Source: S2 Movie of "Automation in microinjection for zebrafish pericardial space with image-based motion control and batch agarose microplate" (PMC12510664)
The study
The authors build a robotic system that injects dyes or human cancer cells into the pericardial space (PCS) of zebrafish larvae. A pose-estimation AI model finds key points on a side-view image and computes a target; a robotic arm then moves a glass capillary needle to it. They test the system with several substances and users.

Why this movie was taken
It documents a run with trypan blue, a visible blue dye (no fluorescence). Larvae are wild-type AB, 2 days post-fertilization, PTU-treated to reduce pigment, anaesthetised and lying on their side in grooves of an agarose plate holding 12 larvae. The plate rotates to bring each larva into view. It is a screen recording of the control software: stereomicroscope view at upper left, logo at upper right, stage and pump controls below. The red dot is probably the AI-chosen target (red in the paper's figures); the small green text is not explained. The printed elapsed time runs from 00:00:00 to 00:02:26. No scale bar.

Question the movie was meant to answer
For each larva, where does the needle go, and where does the dye end up?

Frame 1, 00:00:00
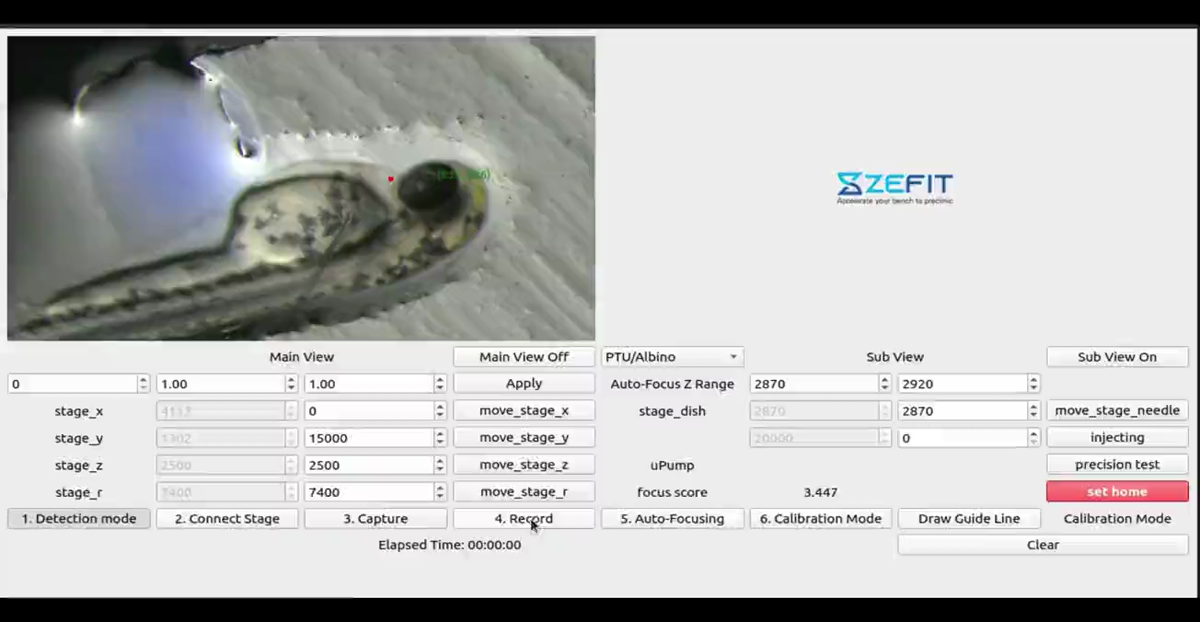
The system is an anaesthetised 2-day-old zebrafish larva whose heart lies in a fluid-filled sac, the pericardial space, between the front of the yolk and the underside of the head. At this age the heart is normally already a beating atrium and ventricle, and the thin, transparent pericardial wall gives it room to move. Because the space is nearly closed, injected material should pool around the heart. Trypan blue makes this testable: intact membranes largely exclude it, so dye placed correctly should stain the pericardial fluid, whereas a misplaced needle would colour the yolk, other tissue or the outside medium.

The larva lies on its side with its belly toward the open well, its yolk tapering into the extension along the trunk. Melanophores still dot the yolk, head and trunk and the eye is dark, so PTU has left considerable pigment, but the region between yolk and eye is pale enough for dye to show. The probable target sits there, at the ventral edge, consistent with the pericardial space. A fine, tapering dark line slants from the dorsal side across trunk and yolk; it is probably the glass needle waiting above the flank. No blue lies inside the larva, so this is the pre-injection state. The diffuse blue beside the yolk is outside the body and is probably stray dye: in the same study's phenol red movie, the needle releases a similar patch into the well before any injection. The heartbeat cannot be judged from one frame.

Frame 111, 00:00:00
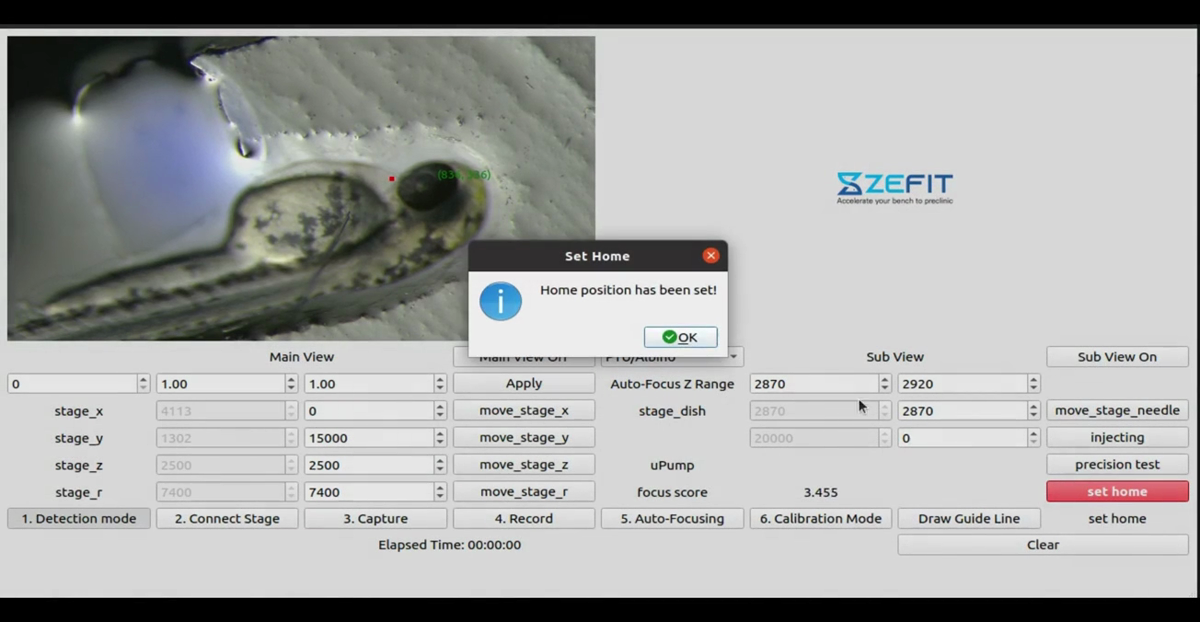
The larva did not visibly change. It stays still on its side, with the body outline, yolk and eye holding their positions. That fits effective anaesthesia, usually with tricaine, which in zebrafish larvae silences neurons through their voltage-gated sodium channels but at standard doses does not stop muscle contracting when stimulated directly (PMC4121177); the agarose groove also helps hold the animal. This stillness matters because a twitch would carry the thin pericardial wall away from the point chosen for the needle. The probable target also remains at the ventral edge between yolk and eye.

The probable needle still lies across trunk and yolk, its tip over the front of the yolk. It dents nothing, and no trypan blue has appeared around the heart, so the pericardial space still seems uninjected while the operator starts recording and sets the home position; the dimming comes from the software dialogs. The blue patch outside the yolk neither spreads nor fades, which argues against dye actively leaking there. I cannot make out a heartbeat, and at this magnification that says nothing about whether the heart is beating.

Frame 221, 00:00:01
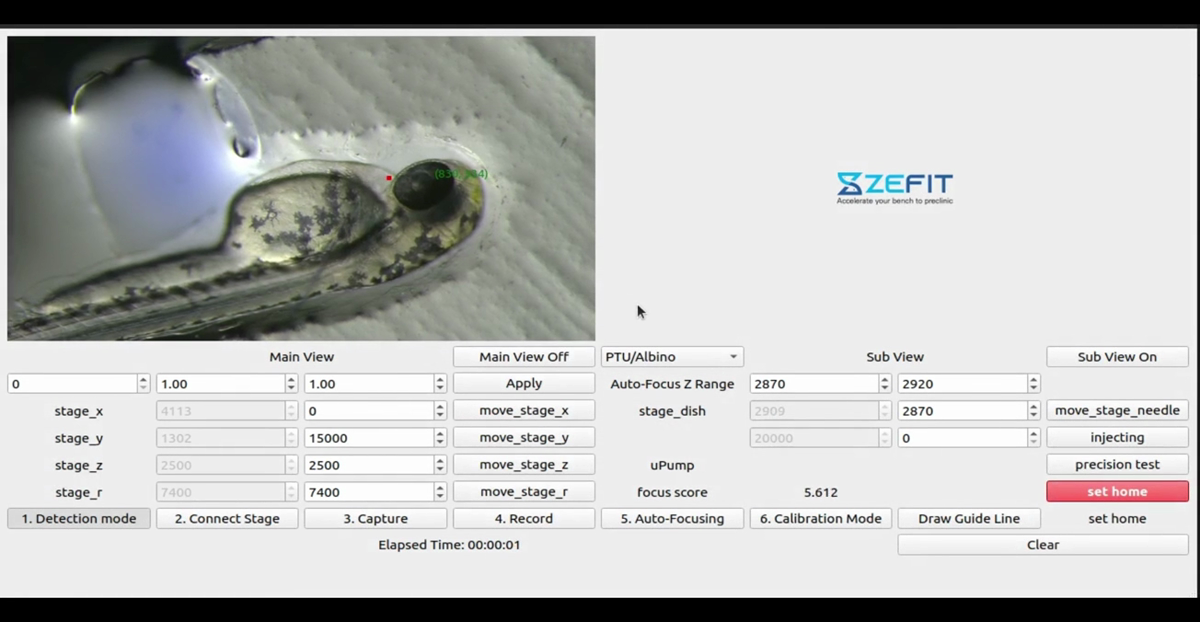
The larva itself did not change and is still uninjected. The autofocus has moved the dish, bringing the whole animal and its groove into sharper focus together, so the clearer anatomy is not growth or movement. The probable needle fades to a faint smear over the trunk as the larva sharpens, so it probably hangs above the flank rather than in it. A thin, pale outline now runs from the front of the yolk toward the eye, probably the body wall over the pericardial space. The probable target sits at this edge, which supports a pericardial aim, though one side view cannot give its depth. No blue is visible there.

The yolk's melanophores now resolve into branched cells with dark arms, meaning their melanin granules are spread outward rather than gathered at the cell centre. PTU blocks tyrosinase (PMC3384602) and so stops new melanin being made, but does not remove existing melanin, which could explain the pigment left here. The yellow along the head is probably xanthophore pigment, whose pteridines and carotenoids do not depend on tyrosinase.

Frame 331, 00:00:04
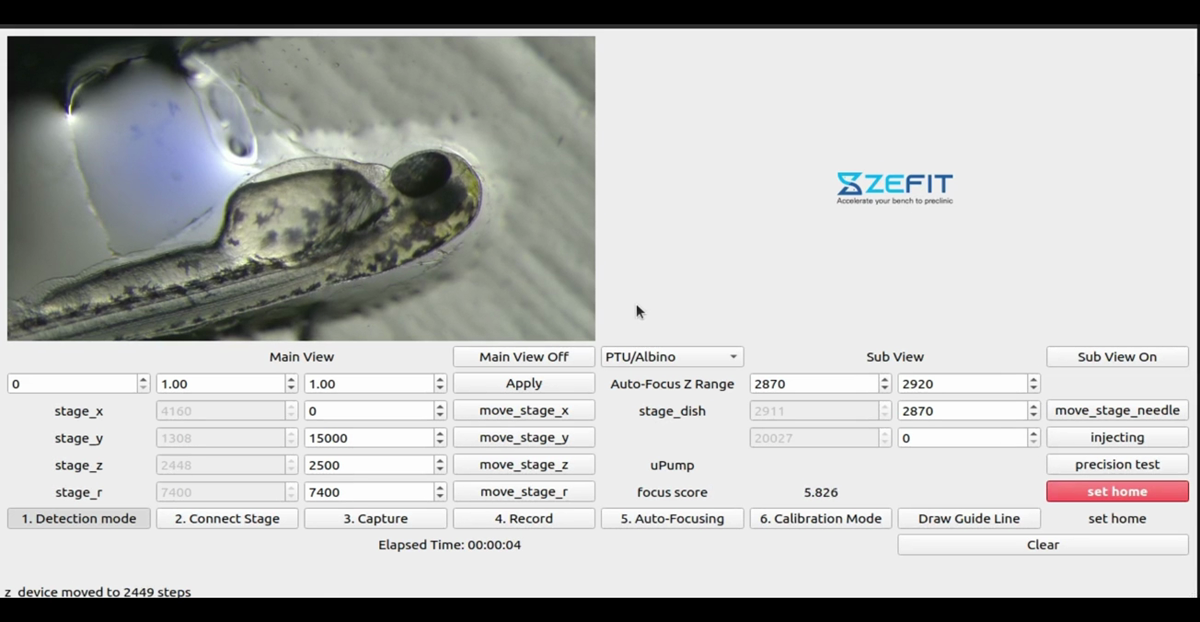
The larva is now being pushed by the descending needle, but it shows no sign of dye yet. At 2448 steps, the end of the z descent, the head moves only slightly toward the belly side. Most of the shift comes as the injection axis starts forward from 20000: by 20027 the head has moved by about a seventh of an eye width and the trunk has begun to slide tailward, while the groove and well stay put. The eye changes profile and the yolk's melanophores change their arrangement, so the body has rolled or bent slightly, which refocusing cannot explain. A blurred dark spot appears over the dorsal edge of the trunk and moves away from the body as z falls, probably the out-of-focus shank of the needle.

The outline between yolk and eye becomes indented, and faint streaks cross the front of the yolk along the needle's line. The thin body wall there probably yields under the glass before it tears; a push just short of penetration would look the same, so entry is unproven. The shift follows the needle's two movements, favouring passive displacement over a twitch, though a weak reflex cannot be excluded. No blue appears around the heart.

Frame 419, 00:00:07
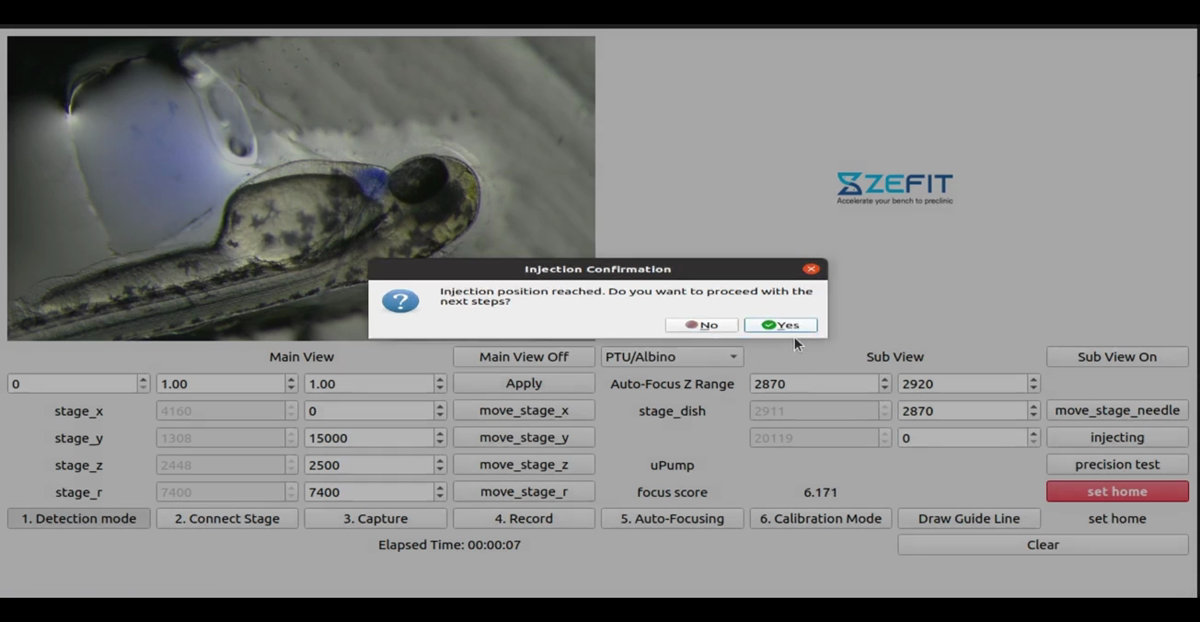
The larva now holds trypan blue around its heart: the dye has very probably entered the pericardial space. The injection axis advances to 20140 steps, displacing the head by about a fifth of an eye width, and backs off to 20120. With the needle then held still, the head drifts back by roughly half of what remained before any dye shows. Pushed tissue therefore gives way around the needle, as expected if the wall has been pierced and slides back along it. At 00:00:06, with the confirmation dialog still open, a compact blue wedge fills the gap between the front of the yolk and the eye. It appears within about a third of a second, too fast for diffusion across tissue, and only after the needle has been at rest, so the pump probably drove it in.

The wedge then stays confined through 00:00:07. The yolk remains unstained, no plume enters the medium and no blue runs along the trunk, arguing against yolk, leaking or circulatory delivery. One side view cannot exclude dye in a neighbouring tissue layer, and the heart itself is not resolved.

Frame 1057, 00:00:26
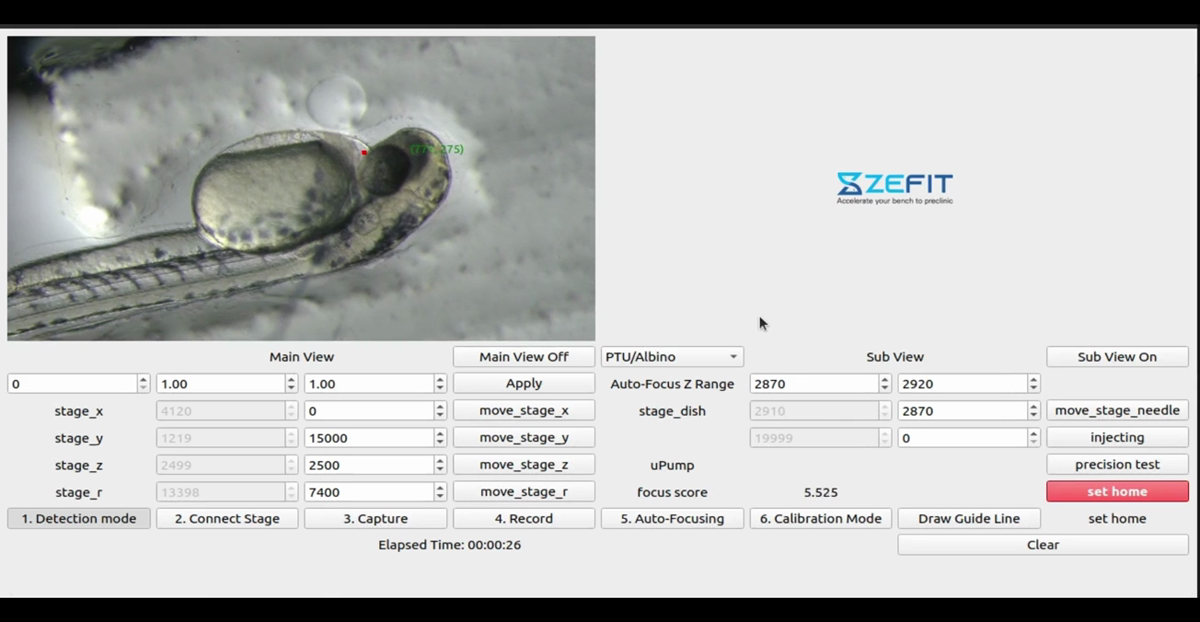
A second larva has now taken up trypan blue around its heart, and the animal in view is a third, uninjected one; the pale space between its yolk and eye is not dye that has cleared.

The second larva was undyed at 00:00:17, though creases crossed the front of its yolk, probably where the needle pressed on the flexible body. By 00:00:19, with the injection axis at 20120, a blue wedge fills the gap between yolk and eye. After the axis withdraws to 19500, the wedge keeps its place through 00:00:22, with no plume outside and no blue yolk. The pericardial wall therefore probably recoils around a small puncture and holds the fluid, at least for a few seconds; slow leakage remains possible.

The same outcome in two larvae strengthens the pericardial reading. The medium beside the second larva looks largely colourless, so the earlier blue patch was probably stray dye in the first well. In the third larva, the probable target again sits between yolk and eye.

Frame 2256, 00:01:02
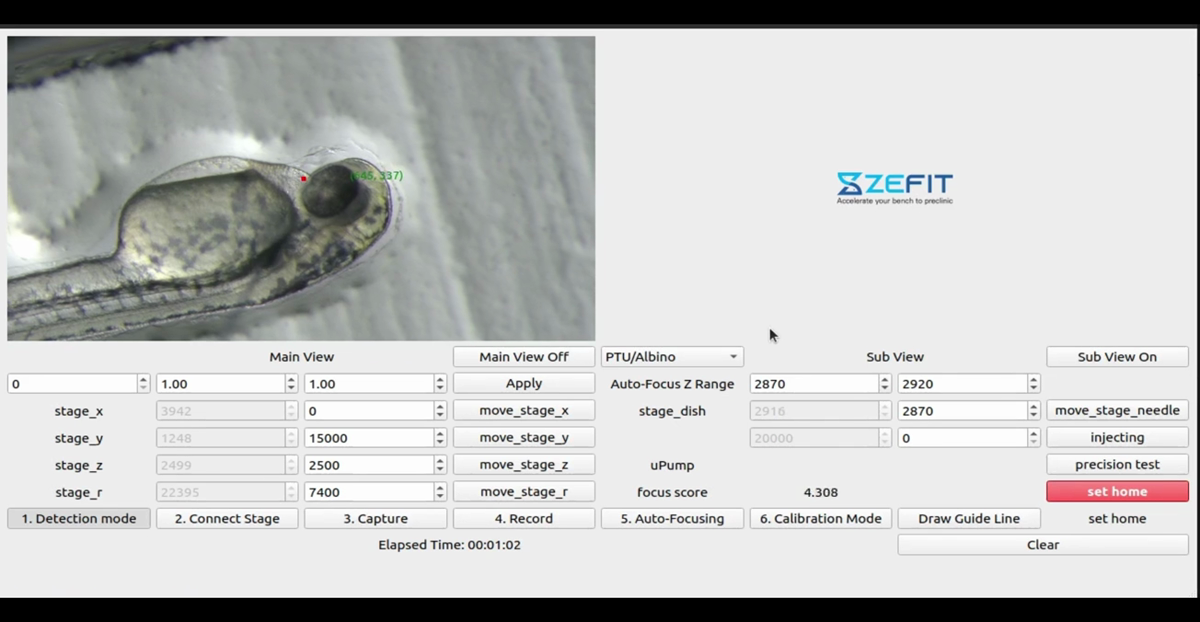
Three more larvae have taken up trypan blue, and the third shows that the dye does not always stay in one place. At 00:00:30 its dye appears as two lobes: a paler one in the gap between yolk and eye, and a denser one farther back, along the ventral face of the front of the yolk. It keeps this shape through 00:00:34. The rear lobe may lie in the perivitelline space, the avascular layer between skin and yolk (PMC13055049), so part of this dose may have missed the pericardial space; a pericardial fold draped over the yolk is the alternative.

The fourth larva (00:00:42) and the fifth (00:00:54) show the usual wedge between yolk and eye. The fifth has an unusually wide clear space under its yolk even before injection, perhaps mild oedema, and its dye stops at the dark partition in front of that space, which supports a separate pericardial compartment.

The needle's route is now readable: its fine shaft comes from the dorsal side, slants across the flank and along the front of the yolk, and ends at the dye. In all three larvae it rests at 20120 with no dye for roughly half a second or more, then blue appears while the confirmation dialog is still open, so delivery is probably by the pump and not by the needle's arrival. The animal now in view is the sixth, still uninjected.

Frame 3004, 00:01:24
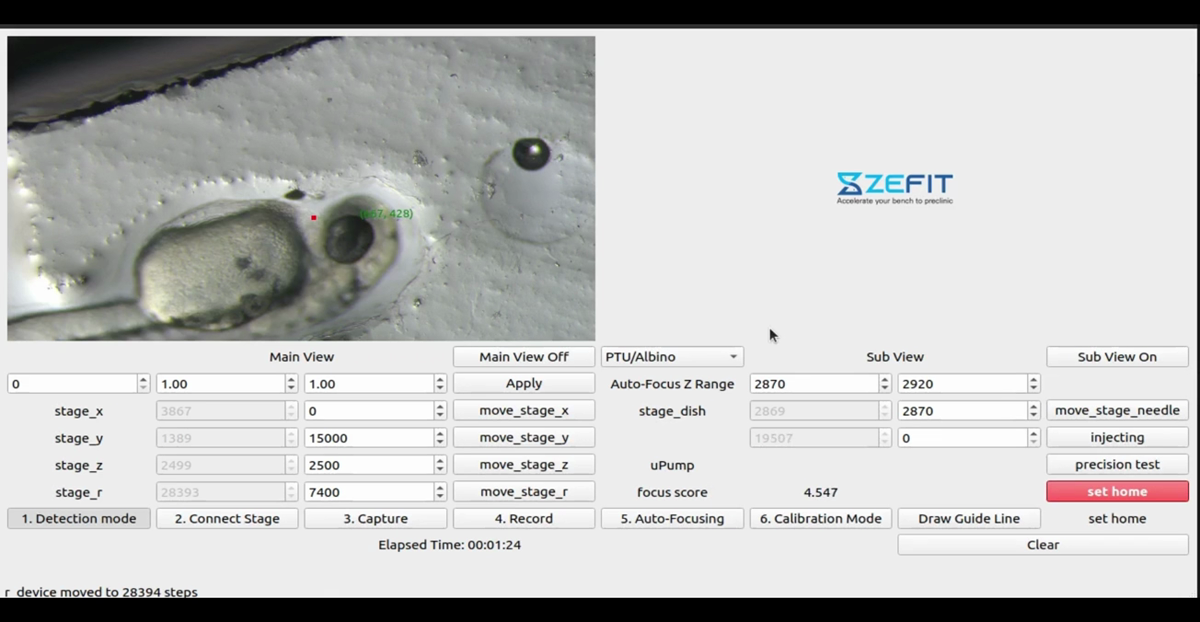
Two more larvae, the sixth and seventh, have taken up trypan blue around the heart. The animal now in view is the eighth and is still uninjected, with the probable target again between yolk and eye.

The sixth larva's yolk front is creased along the needle at 00:01:06 with no dye; at 00:01:07 a wedge fills the gap. In the seventh, the gap behind the eye is clear at 00:01:16, and by 00:01:18, with the injection axis at 20120, it holds a compact blue wedge. In both, dye appears while the confirmation dialog is still open, after the needle has rested in place, so the pump is probably triggered separately; steady leakage from the tip would have shown on arrival.

The seventh larva's wedge grows by about a quarter in visible area as the needle withdraws, before the focus is changed, so the compressed pericardial space probably re-expands and its fluid spreads. The dye persists through 00:01:22, with no plume outside and no blue yolk. The punctured wall therefore again seems to retain fluid for seconds.

The new larva shows far fewer melanophores on its yolk, probably from individual variation or stronger PTU suppression, although the softer focus may hide some cells.

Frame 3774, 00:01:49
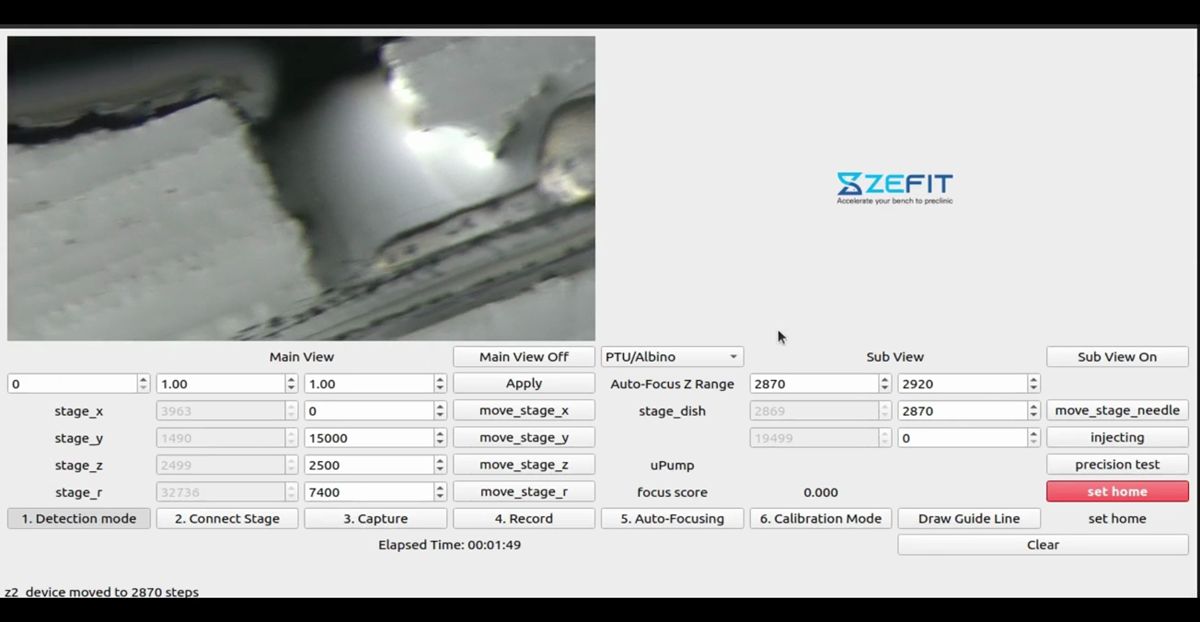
Two more larvae, the eighth and ninth, have taken up trypan blue around the heart. In the eighth, dye fills the gap between yolk and eye at 00:01:31, after the needle has rested at 20120 for more than a second without visible release, and the wedge hardly changes in size when the needle leaves. At 00:01:44, with the injection axis at 20120, the ninth larva's head has been displaced, the front of its yolk is creased and no dye is evident, so the flexible body again deforms before delivery. By 00:01:45 a narrow blue wedge lies between yolk and eye.

The ninth larva's wedge then grows by about half in visible area as the needle withdraws, at 00:01:46, and reaches deeper along the front of the yolk. The focus does not change during this growth, so refocusing does not explain it. The compressed pericardial space probably re-expands and its fluid mixes, perhaps helped by heartbeats, which cannot be resolved. By 00:01:48 the eye and yolk have nearly regained their pre-injection arrangement. No plume or blue yolk appears.

The heavily pigmented trunk and yolk extension now passing through view probably belong to this larva as the plate rotates; its dyed region is out of sight, so longer retention is untested.

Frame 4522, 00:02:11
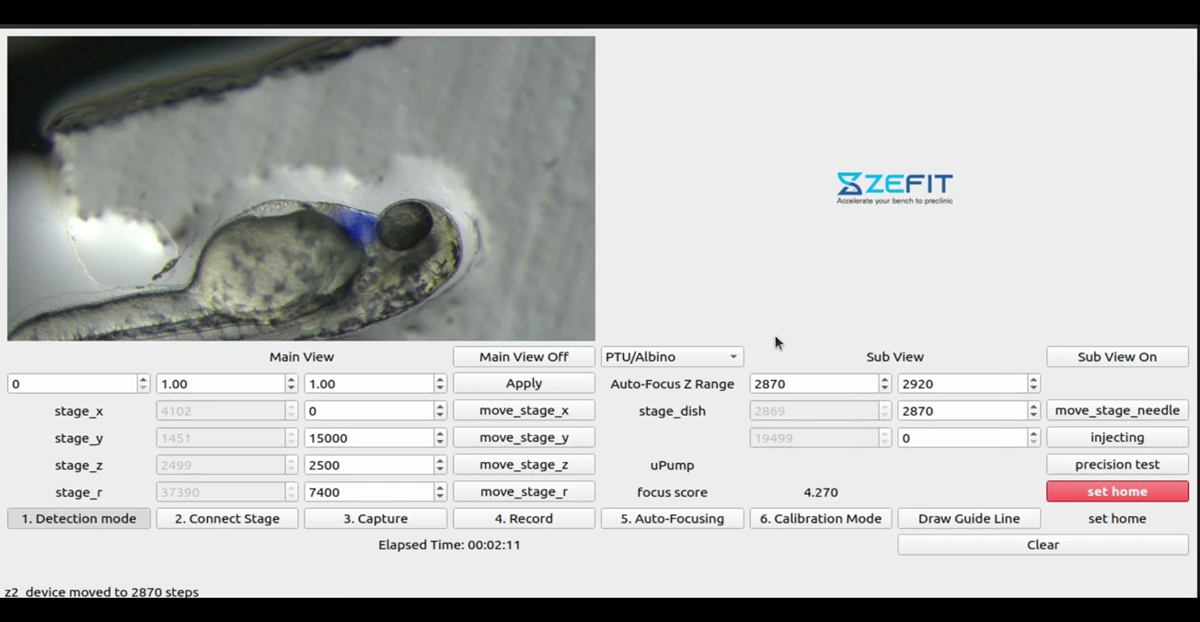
Two more larvae, the tenth and eleventh, have taken up trypan blue around the heart. The tenth is undyed as the needle reaches 20120; at 00:01:56 a broad wedge appears between yolk and eye, and it is still there at 00:01:59.

The eleventh is undyed at 00:02:06. At 00:02:08, with the injection axis at 20120, its yolk is creased but no blue is evident, so tissue deformation again precedes visible delivery. At 00:02:09 blue fills the gap while the needle is still in place. The needle withdraws at 00:02:10, and by 00:02:11 the crease has faded and the head is nearly back in place, as expected of passive elastic recoil.

The dye is uneven, densest deep between yolk and eye and paler toward the ventral wall. This could reflect incomplete mixing or a thicker fluid layer there; the heart itself remains unresolved. The yolk stays unstained and no plume appears, again supporting pericardial delivery with retention for at least seconds.

